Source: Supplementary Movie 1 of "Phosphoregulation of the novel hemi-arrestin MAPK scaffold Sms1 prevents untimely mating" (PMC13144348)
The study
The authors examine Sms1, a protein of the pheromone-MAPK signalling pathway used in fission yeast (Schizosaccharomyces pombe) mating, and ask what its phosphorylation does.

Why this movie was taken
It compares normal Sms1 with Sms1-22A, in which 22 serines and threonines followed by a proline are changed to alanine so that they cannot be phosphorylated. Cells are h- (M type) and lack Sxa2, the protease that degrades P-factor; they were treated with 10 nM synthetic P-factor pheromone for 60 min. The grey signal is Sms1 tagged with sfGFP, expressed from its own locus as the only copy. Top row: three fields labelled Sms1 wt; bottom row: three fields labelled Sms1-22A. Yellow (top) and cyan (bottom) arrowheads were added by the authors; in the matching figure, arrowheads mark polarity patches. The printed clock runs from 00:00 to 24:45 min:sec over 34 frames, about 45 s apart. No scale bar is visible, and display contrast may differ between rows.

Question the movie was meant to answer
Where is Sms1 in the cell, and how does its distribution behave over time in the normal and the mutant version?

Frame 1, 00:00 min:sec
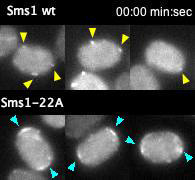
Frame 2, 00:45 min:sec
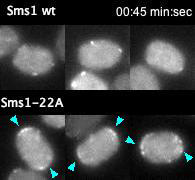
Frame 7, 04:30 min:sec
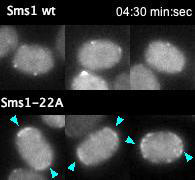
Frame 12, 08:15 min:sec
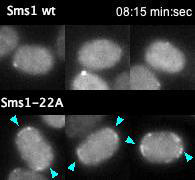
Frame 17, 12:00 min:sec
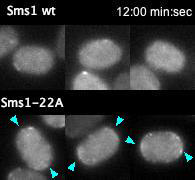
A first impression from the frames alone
A dominant Sms1 patch grows as a second patch in the same cell fades, and the second site lights up again only after the dominant one is gone. Seen: two strong foci at 00:00-00:45; the edge focus fades by about 02:15 while the apical patch enlarges to about 06:00. A small flank spot flickers at 03:45 and does not grow. After the apical patch and its weaker successor are gone (22:30), a spot returns near the original edge site at 24:45. Inference: a mature patch may suppress rivals in the same cell by depleting shared components or by a diffusible inhibitor, and the losing site may keep a latent mark. The middle cell held two foci together for over four minutes, so suppression may depend on patch size. One cell, cropped, and the final spot is in one frame only.

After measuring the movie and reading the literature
Mating-signal patches take turns in one yeast
In one cropped yeast cell a signalling spot fades while and just before another spot enlarges, but this happened once, none of eight spot pairs in three cells is reliably opposed, and nothing in the movie tests whether one spot suppresses another.

The decisive test comes first: showing suppression needs many whole, unsaturated cells and removal of one patch. This movie offers one cropped cell and one hand-over, so cause is untested.

Fission yeast looking for a mate build small membrane patches of signalling proteins that appear and vanish around the cell edge. The first reader saw one Sms1 patch grow while another faded, and proposed that a mature patch suppresses rivals and that the loser keeps a hidden mark.

The events are real. Relative to cytoplasm, the edge focus fades in place from 00:45 to about 03:45. Both foci dip at the first step; the apical area then rises from 10 to 18 pixels as the edge finishes fading, and jumps to 28-34 pixels from 04:30, after the edge has gone. This order fits freed material being captured by the survivor at least as well as a growing patch driving the loss. Early peak heights are clipped and cannot be used.

The later history is less favourable. The apical patch vanishes at 15:00, yet the edge site stays dark through 18:00; a brief spot lights at the opposite edge instead, and a weak apical successor follows at 18:45-21:00. The final edge signal has faint precursors from 22:30, is strong in one frame, lies about 4 pixels away and is cut by the crop.

Correlations do not settle it. Edge and apex give r=-0.19, p=0.47 overall; the first ten frames give r=-0.71, p=0.12, with the window chosen afterwards. Across three wild-type cells, 0 of 8 checked pairs is significantly negative. In the middle cell two foci coexist about 4.5 minutes and fade together (r=+0.37), while another pair alternates (r=-0.35, p=0.26). That cell's right site lights twice at the same place, so site reuse does occur, but a favoured cell end would explain it. Power is low: coupling is untested, not refuted.

The source paper reports dynamic Sms1 patches in these cells and explains turnover by MAPK phosphorylation removing Sms1. Its kymographs show similar transient patches. I found no analysis of coupling. The nearest paper, PMC6070293, already describes disappearance and reappearance, occasional coexistence, and modelled competition for a limiting activator in fission yeast; competition is shown experimentally in budding yeast. Only a single, unreplicated Sms1 example remains as new.

Best account: ordinary exploratory turnover, perhaps with some competition.

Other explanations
1. Competition for a limited shared pool, about 25%. For: loser fades while winner starts to rise, with the main rise after; competition for limiting GEF is in the fission yeast mating-patch model and shown in budding yeast. Against: both foci drop together at the first step of fading; 0 of 8 pairs significant; coexistence and joint fading in the middle cell.

2. Focus change or crop as the main cause, about 9%. For: cell cut by the lower edge; last spot touches the crop; I found no z-stack stated for this movie. Against: first fading occurs in place and in view while other spots stay sharp. A local focus change cannot be excluded.

3. Diffusible inhibitor from a mature patch: not separable from rival 1 here; no specific support.

4. Latent mark or preferred site. For: the middle cell's right site lights in frames 1-7 and again in frames 22-26 at the same place, so site reuse is clear in 1 cell; the neighbour's return is possible reuse. Against a mark: the neighbour's return is about 4 px off, cropped and strong in one frame; a cell end that favours patches would do the same (inference).

5. Bleaching or drift alone: rejected for the timing; clipping still prevents use of early heights.

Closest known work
Nearest: PMC6070293 (opened). Fission yeast mating patches vanish and reappear elsewhere; cells occasionally hold more than one patch at different stages; in the model, decay of one patch releases limiting GEF and lets a competing patch start. Same organism and behaviour; differs in marker (Ras1-GTP, not Sms1), and competition is modelled. Left as new: only one unreplicated Sms1 hand-over consistent with that model.
PMC4728132 (opened): budding yeast clusters compete for a shared pool; other species, about 1.5 min.
PMC8116050 (opened): competition slows as sites saturate, so sites coexist; budding yeast.
PMC7464287 (opened): model of anticorrelated fission yeast tip oscillations from a limiting component; vegetative tips, Cdc42.
PMC13741952 (not opened, abstract only): growth memory at fission yeast ends; loosely related to the latent mark.

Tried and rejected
Automatic outline kymograph failed because the neighbour merges with the middle cell; replaced by a hand-placed path. Whole-perimeter angular profiles were contaminated by neighbours. An automatic all-spots correlation screen (output truncated) gave pairs of both signs, a few negative with p near 0, in wild type and mutant; many sites were noise or off-centre and pairs were uncorrected for multiplicity, so it is not evidence either way. A first edge box fell misleadingly early because its threshold was cytoplasm level at a dim rim. Migration of the edge focus into the apical patch: no travelling track. My first draft called the apical patch flat during the fading; wider measures show a gradual rise, and this is corrected.

